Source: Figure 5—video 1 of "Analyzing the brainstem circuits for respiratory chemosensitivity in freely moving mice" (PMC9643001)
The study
The authors image calcium in brainstem nuclei of awake, freely moving adult mice with a GRIN lens and head-mounted mini-microscope, while recording breathing by whole-body plethysmography and changing inspired CO2.

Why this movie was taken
It is an example recording from the rostral medullary raphe of a C57BL/6 mouse given AAV9-syn-GCaMP6s (synapsin promoter, so serotonergic and other neurons may be labelled; brighter when calcium rises). Top right: filtered, motion-corrected fluorescence, 824 x 650 µm, with hand-drawn outlines around measured cells. Top left: fluorescence traces of four cells, three red and one purple; the colour code is not explained in the caption. Bottom left: inspired CO2 (about 3 min each at 3% then 6%, after and before 0%) and the breathing trace. Bottom right: video of the mouse in the chamber. The traces are shown whole from the start; time axes are in seconds, about 600 s in total.

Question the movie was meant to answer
Does calcium activity in individual raphe neurons change with inspired CO2, and if so, when and in what pattern?

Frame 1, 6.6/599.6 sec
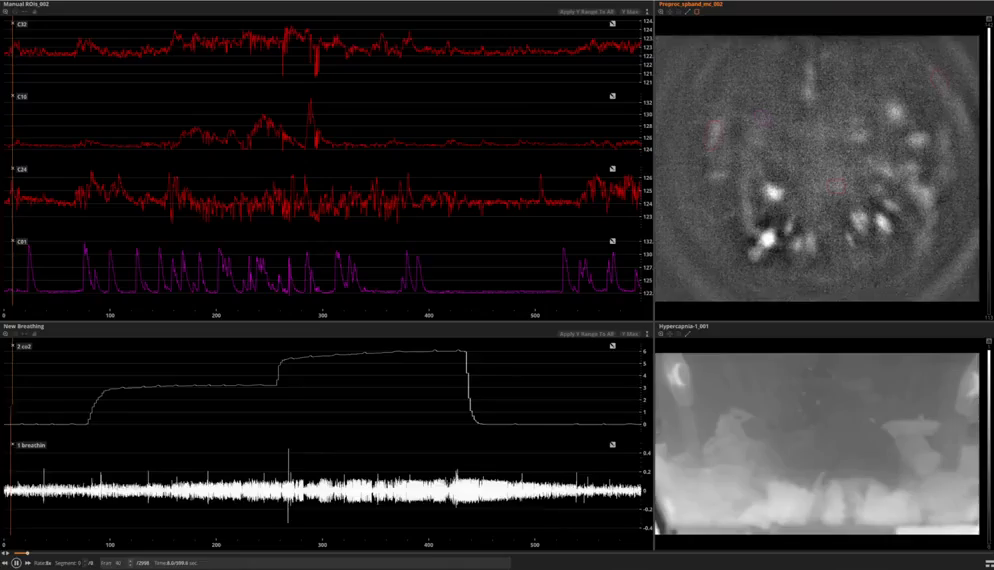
The rostral medullary raphe is a midline brainstem nucleus that mixes serotonergic neurons with GABAergic and other cells. It projects to the respiratory rhythm network and to spinal motor and autonomic targets. Inhaled CO2 raises arterial and brain PCO2 and lowers pH. In brainstem slices, about half of the medullary raphe serotonergic neurons tested fire faster when acidified and the rest barely respond (PMC9280690); how much they drive breathing in awake animals is debated. Raphe firing also follows arousal and movement, so a calcium rise alone would not prove chemosensitivity. Here the synapsin promoter puts GCaMP6s in neurons of any transmitter type, and 3% then 6% CO2 will test whether each cell follows the gas level, prefers one step, or ignores it.

At 6.6 s inspired CO2 is zero and breathing is low in amplitude and fairly regular. The four traced neurons sit near their baselines, with C24, one of the noisiest, beginning a small rise. Yet a scatter of other somata is already bright. They may be firing, carry tonic calcium or express the indicator strongly; one moment cannot separate these, nor show whether the mouse is at rest. C01's displayed trace has a full transient near 24 s, well before the CO2 reading rises at about 79 s, so at least that neuron is spontaneously active.

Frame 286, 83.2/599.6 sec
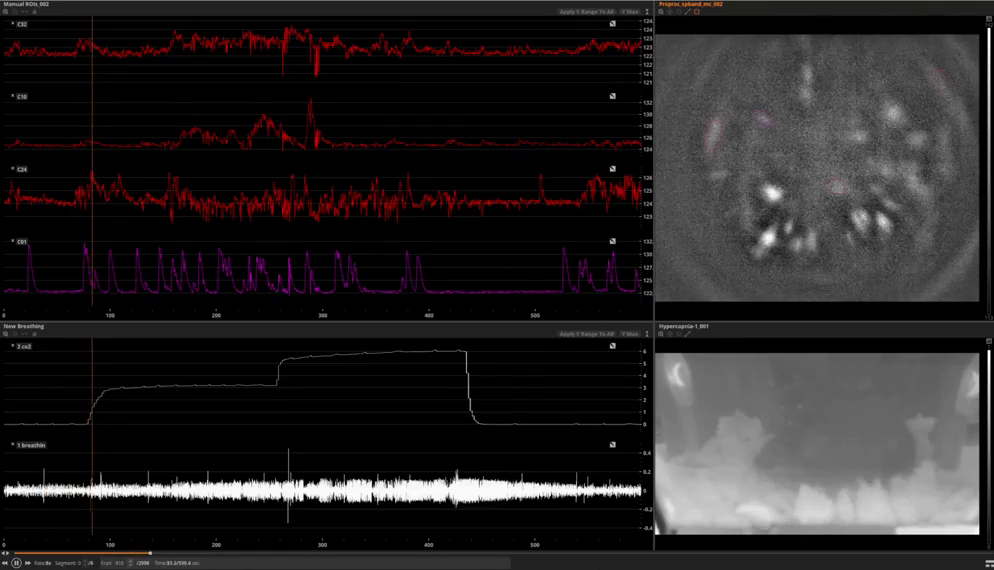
The raphe network appears to follow behavioural state while the mouse breathes room air. Several unoutlined somata dim together by about 20 s and stay dim until about 65 s while the view of the chamber barely changes, so the mouse is probably still. They brighten again by about 70 s, when the scene changes. Their brightness is therefore not just strong expression, and probably includes activity linked to movement or arousal. Small focus shifts as the head moves could add to it.

The traces agree: C24 quietens through the still period, then it and C32 rise from about 68–70 s. C01 behaves differently: it fires once at 24 s in the quiet mouse, flooding its soma and thin processes with calcium, and again at about 75–77 s. C10 stays flat apart from a slight bump.

The CO2 reading begins to climb at about 79 s and is just above 1% now, with breathing amplitude hardly changed. These early rises look too early to be CO2 responses. But in a later study with comparable methods the analyser read the inflow 15–20 s late (PMC10773801), so gas may have reached the mouse sooner if this trace is uncorrected. Activity sustained through the 3% step will be more telling.

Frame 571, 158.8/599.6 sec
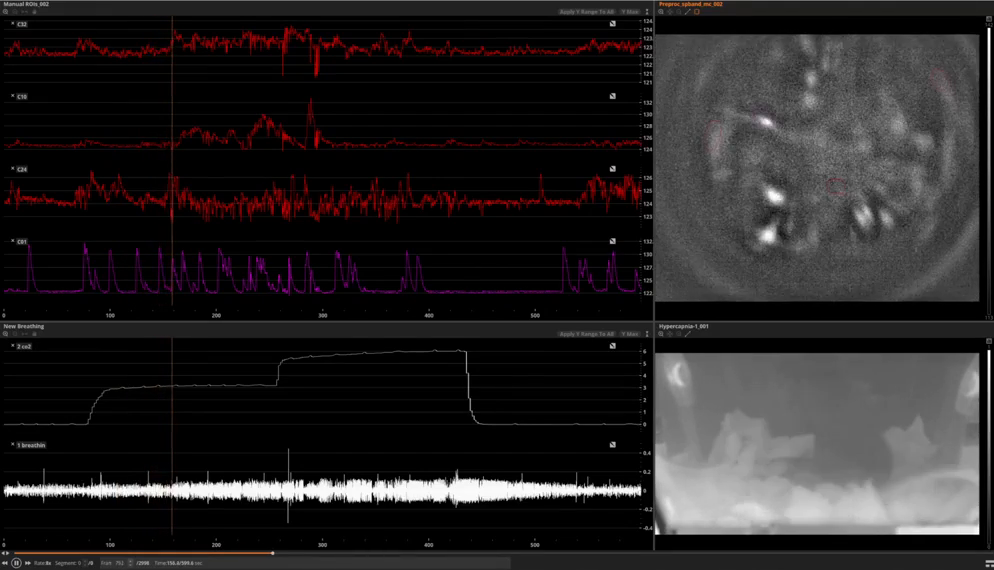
The raphe network is now about a minute into the 3% step, and its cells differ even while the mouse is quiet. The inspired CO2 reading settled near 3% by about 100 s, and breathing has widened only modestly, so chemoreflex drive is building gently.

C24 stays raised until about 115 s, with a second peak near 108 s, although the chamber has been nearly still since about 84 s. That outlasts the movement by some 30 s, so a transient response to rising CO2 is possible, as is lingering arousal. No distinct soma is visible inside the outline that matches its trace, so out-of-focus signal may contribute. C32 subsides sooner, by about 95 s, and C10 stays near baseline.

C01 follows a small transient at 86 s with full ones at about 100, 126 and 147 s, and its soma and thin process are lit again by 158 s. The 100 and 126 s bursts fall in the still period, whereas the earlier stillness in room air contained one. CO2 may be raising its excitability, but the baseline is too short to be sure.

Unoutlined somata fade by about 121 s and brighten from about 130 s, as shifting bedding shows the mouse moving again. C24 and C32 rise abruptly at 155–160 s in the same bout, so arousal as well as delayed CO2 drive could explain those rises.

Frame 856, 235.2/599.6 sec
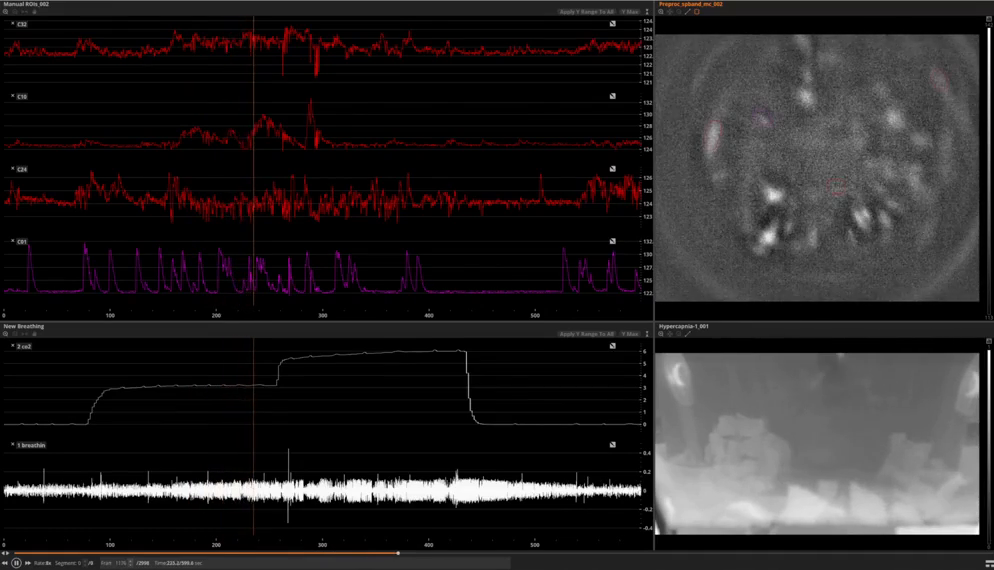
The raphe network is more active late in the 3% step although the mouse has become quieter. The movement bout ends at about 165 s, and the bedding then shifts only occasionally. C10, silent until now, rises from about 165 s, peaks near 180 s and sags by about 205 s. After a second rise near 213 s it drops abruptly at 217–222 s, then climbs again from 230 s. An outlined soma at the lateral edge of the field brightens and dims on that schedule, so it is almost certainly C10. C32 also holds its raised level after the movement stops, unlike its brief room-air rise, whereas C24 sits at or slightly below baseline with brief dips.

C01 keeps bursting, near 168, 185, 203–213 and 231 s, lighting its process and going dark in between. Intervals of mostly 10–20 s in a quiet mouse, against one burst in the quiet room-air period, strengthen the case for raised excitability.

Breathing amplitude grows over the same period at a nearly constant 3.2% CO2, which fits slowly building brain CO2. C10, C32 and C01 are thus all active while movement is low, so arousal visible as movement is a weaker explanation than CO2, though inner state is unseen. C10's abrupt trough does not follow the gas. Its soma looks blurred then, and the tissue slips by about 20 µm near 231 s, so focus probably contributes.

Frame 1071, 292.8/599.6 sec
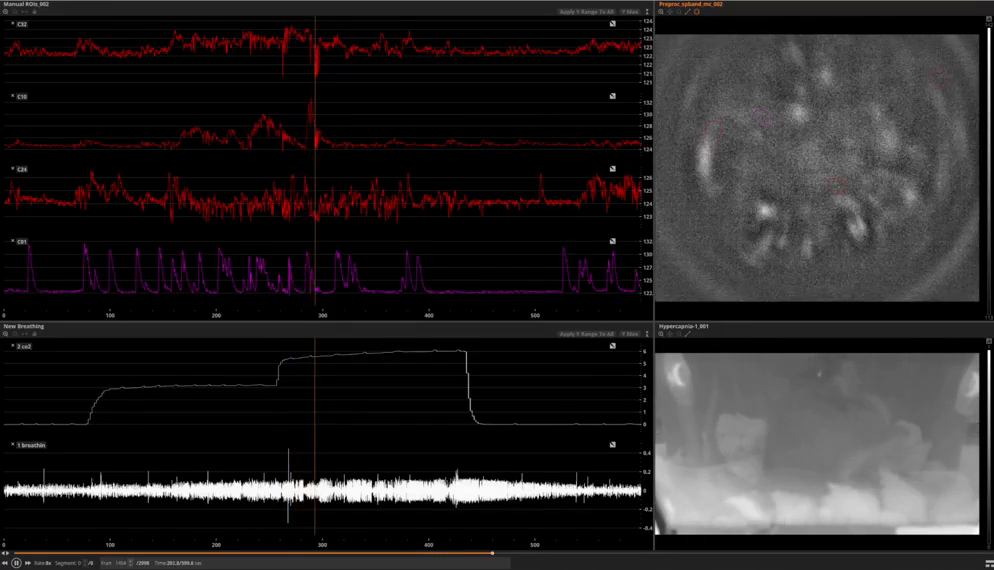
The raphe network enters the 6% step without a uniform response, but C32 reaches the highest level of its displayed trace. Inspired CO2 jumps from about 3% to above 5% near 258 s, and breathing deepens further. A brief, very large deflection at about 268 s could be a sigh or body movement.

C32 climbs from about 265 s and stays high to about 287 s, apart from sharp dips that are probably movement. Higher CO2 may drive this, but the mouse also grows more active. C10 peaks near 245 s, before the reading steps up, and then declines slowly; a spike-like drop at 262 s coincides with tissue displacement, and it reaches baseline only at about 282 s. At 283–286 s C01 and most unoutlined somata flare together while C10 is still dim, probably a shared arousal input or refocusing. C10 follows with its largest spike at 286–290 s, as the field blurs and changes focus, so its size is uncertain.

C01 fires smaller transients around 235–250 s, then a weak one at about 259 s, one with the breathing deflection and a large one at 285 s. Extra CO2 is not speeding its bursts so far, which weakens my excitability argument.

The tissue slips about 20 µm near 264 s and about 30 µm by 292 s. The C10 soma remains bright outside its outline then, so its trace's latest fall is at least partly displacement rather than silencing.

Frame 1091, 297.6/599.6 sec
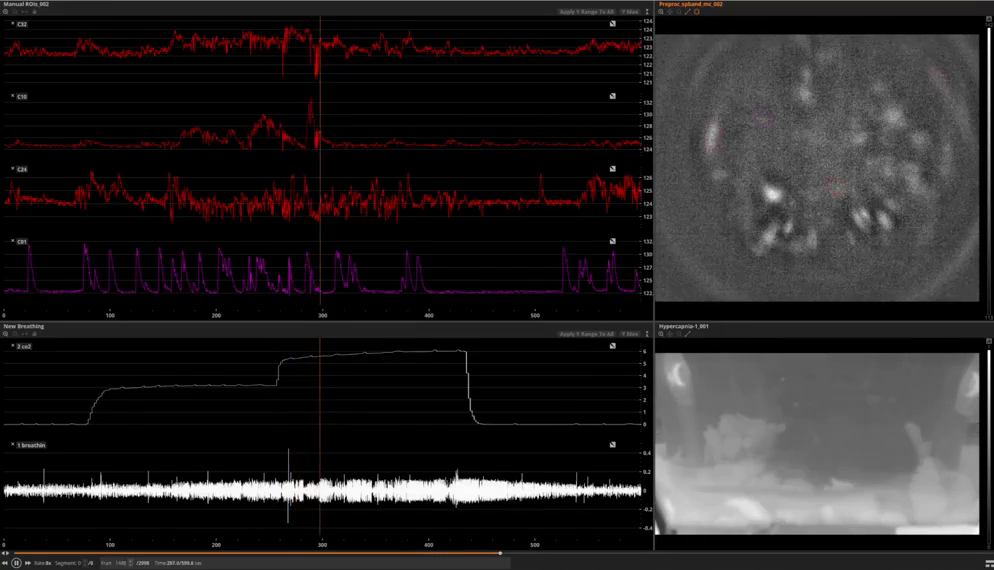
The raphe neurons show no clear new response to CO2 over these five seconds. Inspired CO2 creeps upward only slightly, near 5.6%, and breathing stays deep, so chemoreflex drive is essentially steady, whereas the tissue moves. The somata slide back together toward their outlines, and the putative C10 soma refills its own while still bright. C10's trace partly rebounds after its abrupt drop, confirming that the drop was largely displacement rather than silenced firing. C32's deep dip reverses over the same seconds, and an outlined soma at the opposite lateral edge, probably C32, reappears.

C01's outline stays dark after realignment, which fits a real pause between bursts despite high CO2. Elsewhere, several somata sharpen and one blurred profile resolves into separate bodies, so their apparent brightening is probably refocusing more than calcium entry. The bedding has been rearranged again, suggesting that the mouse's movement shifted the brain under the lens; any arousal-linked firing is inseparable here.

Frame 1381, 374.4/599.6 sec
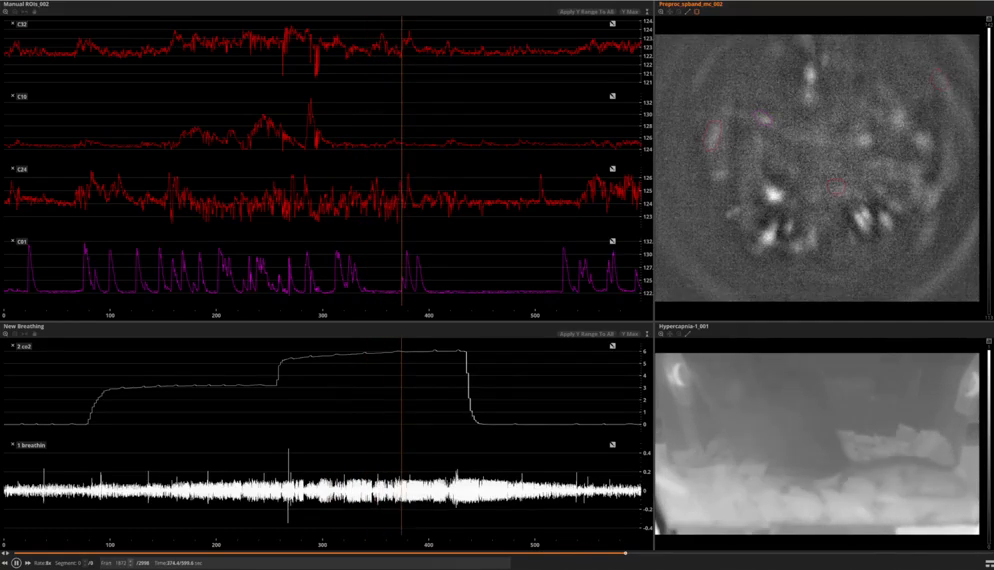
The raphe neurons shown are mostly less active as the 6% step continues, although the CO2 stimulus is not weakening. Inspired CO2 creeps from about 5.6% to 6%, and breathing grows slightly deeper. C10 falls toward baseline after 300 s, reaches it by about 310 s and stays there apart from small bumps. Its soma, now back within its outline, fades with it, so after the earlier displacement its calcium did fall. C32 also sags from its early 6% level and is near rest by 320–345 s, but jumps again at about 355 s and is rising once more now. C24 fluctuates with brief peaks.

C01 fires two burst clusters, at about 313–318 and 325–331 s, then stays silent for some 40 s. Its soma and process are just relighting as a new transient begins. That long pause argues against my earlier idea that CO2 steadily raises its excitability.

The mouse moves more than during late 3% CO2, with much shifting of bedding around 345–375 s, when C32 and C24 peak. Movement may explain those peaks, but neither movement nor CO2 sustains C10. Adaptation, inhibition by other raphe cells or a change in behavioural state could explain its decline.

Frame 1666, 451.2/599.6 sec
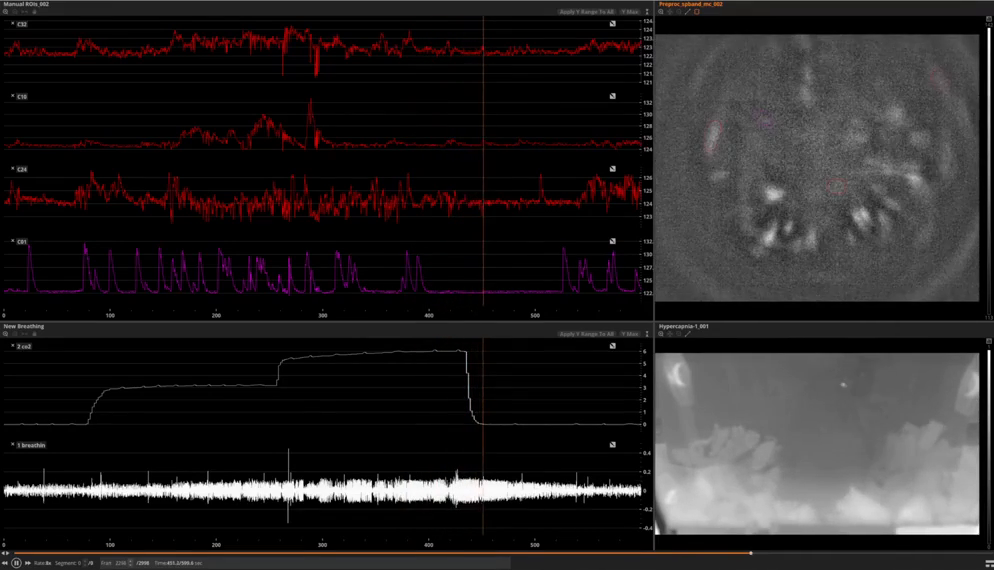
C01 falls silent long before the gas is removed, and the wider network quietens when the mouse stops moving. C01 fires two transients, near 380 and 390 s, then stays at baseline for about 40 s while inspired CO2 is at its 6% peak; its soma and process remain dark at 451 s. High CO2 is therefore not sufficient to drive it. Adaptation, inhibition by other raphe neurons or a change in state could be the cause.

C32 rises with C01's first transient and briefly again near 417 s, while C10 shows only small bumps. An unoutlined midline soma flares for about 10 s around 415–424 s, together with several clustered somata, in the mouse's last movement bout. They dim by about 430 s, once the chamber becomes still, and C24 flattens by about 440 s. The CO2 reading is still 6% until about 435 s and reaches zero near 450 s, so stillness seems to precede gas removal and better explains the quieting. If the analyser lags by 15–20 s, as in a later study (PMC10773801), the two could coincide.

Breathing reaches the greatest depth of the recording so far around 420–450 s and stays deep as the reading falls, presumably because brain CO2 clears more slowly than inspired gas.

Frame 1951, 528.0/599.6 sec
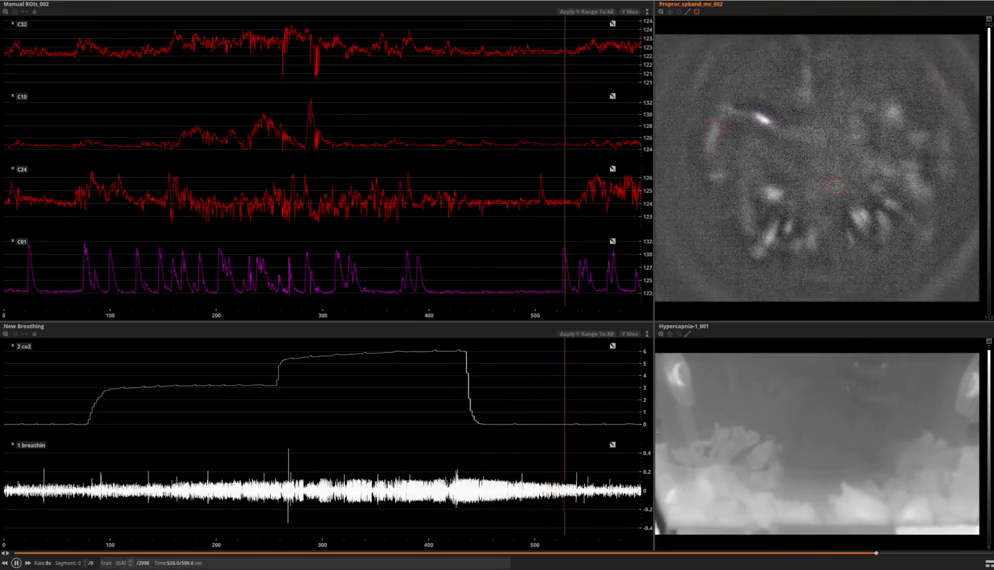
The chemoreflex is winding down in a quiet mouse. With inspired CO2 at zero throughout, breathing amplitude shrinks gradually toward its early level over more than a minute. This slow decay fits CO2 washing out of blood and brain, plus central respiratory drive that outlasts the stimulus.

C01 ends its silence only at about 526 s, when a single large transient floods its soma and thin process with calcium. Its pause lasted roughly 130 s, spanning late 6% CO2 and over a minute of room air, and it resumes as breathing nears baseline. The chamber view is nearly unchanged before and during this burst, so no visible movement triggers its return. Slow clearing of an inhibition linked to high CO2 could explain the pause, as could an unseen change of state; one trial cannot decide. A similar pattern, most active at 3% CO2, quiet afterwards and rebounding after the gas, was common in a neighbouring chemosensitive nucleus (PMC10773801). Either way, its firing does not simply scale with inspired CO2.

C10 and C32 stay near baseline. C24 remains flat except for one brief transient near 505 s, which C01 does not share. Some unoutlined somata dim modestly without tracking the gas, so state or focus could contribute.

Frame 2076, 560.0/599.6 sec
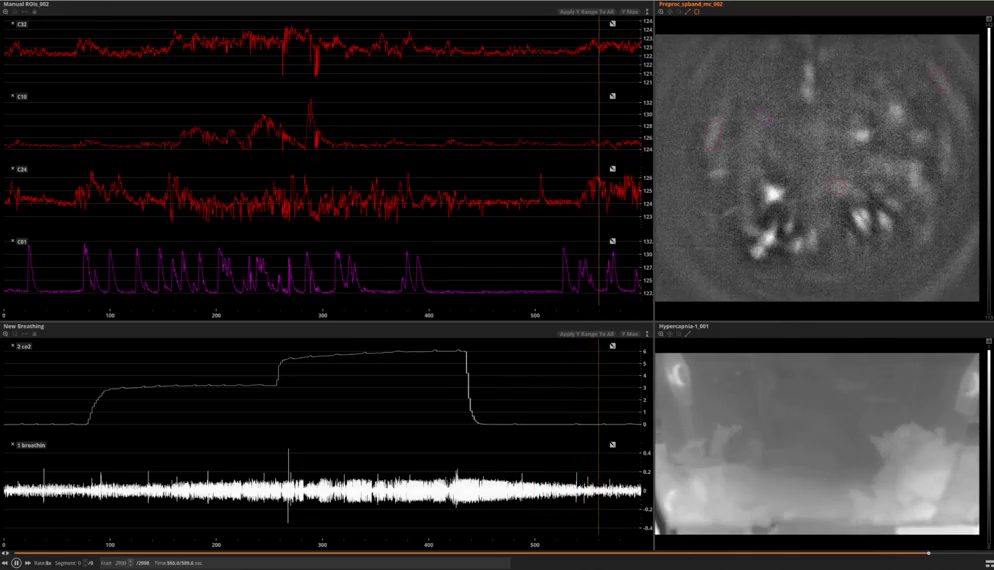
The raphe network re-engages in room air, with no CO2 stimulus to explain it. Inspired CO2 stays at zero and breathing is already close to its early amplitude. A brief breathing deflection near 539 s, probably a sigh or body movement, comes just before the change. The clustered unoutlined somata are dim until about 539 s, brighten sharply by 544 s and stay bright while the mouse rearranges its bedding. C24 starts fluctuating upward and C32 rises modestly over the same seconds, much as both did in the first movement bout near 70 s. This strongly favours arousal or movement as a driver, although refocusing may add to the brightening.

C01 fires a smaller cluster around 541–551 s, then goes dark by 560 s. Its first burst came before the visible movement, so waking activity alone may not explain its return.

C10 stays flat throughout. Movement is therefore not sufficient to raise it, which leaves room for CO2 to have contributed to its earlier rise, perhaps jointly with behavioural state.

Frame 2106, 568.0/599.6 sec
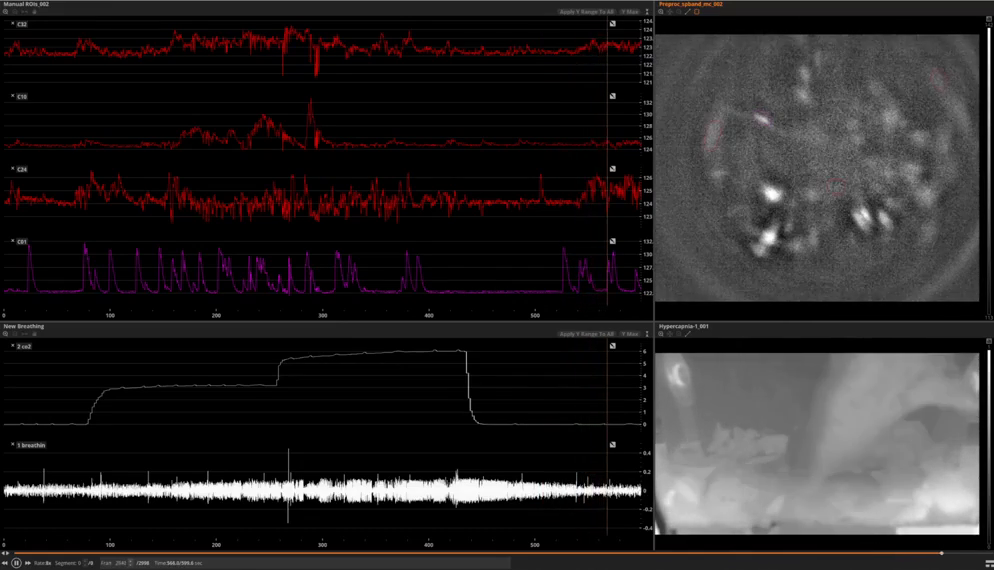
C01 re-enters its burst mode in room air, while inspired CO2 is zero and breathing is near its early amplitude. Its outline stays dark until about 566 s, then the soma and thin process light up together within roughly two seconds. That speed fits a rapid run of spikes loading both compartments with calcium. The burst comes about 20 s after the last cluster, a spacing like that early in 3% CO2. Elevated inspired CO2 is therefore not needed for this tempo while the mouse is active, although rebound after hypercapnia remains possible.

Several clustered somata and a small midline one brighten at about 564 s, two to four seconds before C01, while another fades from about 562 s. The population is thus changing around the burst but not in step with it. Large shifts of bedding, and perhaps the mouse's body, sweep the chamber over the same seconds, so a shared arousal input could reach these cells at different delays, and a focal shift could add to the changes. C24 keeps fluctuating at a raised level and C32 stays modestly elevated, again fitting behavioural state, while C10 remains flat.

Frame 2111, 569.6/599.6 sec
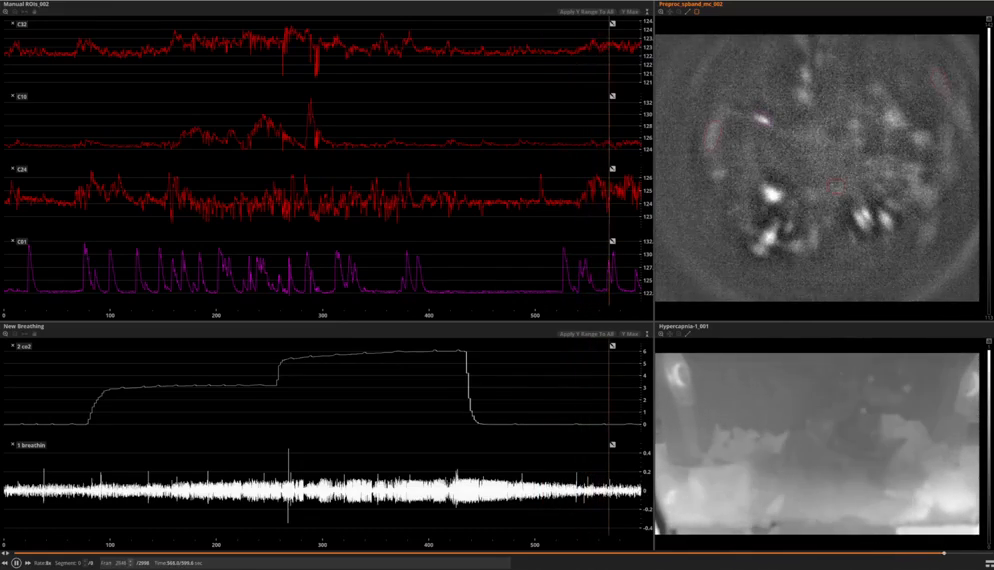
C01 holds its calcium load after the movement ends, so its burst does not simply follow motion from moment to moment. The large pale form, probably part of the mouse's body, leaves the view early in this 1.6 s interval, and the chamber then stays almost still. C01's soma remains bright, while its thin process looks fainter. Calcium may be clearing faster from the narrow process than from the cell body, although a slight focus change could do the same. GCaMP6s decays slowly, over a second or more after spiking, so the glow cannot show whether C01 is still firing or has just stopped.

The clustered unoutlined somata also stay bright, as expected if arousal outlasts a single movement or their calcium decays slowly. C10 stays near baseline, and C24 and C32 show no clear new response. Inspired CO2 remains zero and breathing low in amplitude, so no new chemical stimulus explains C01's activity.

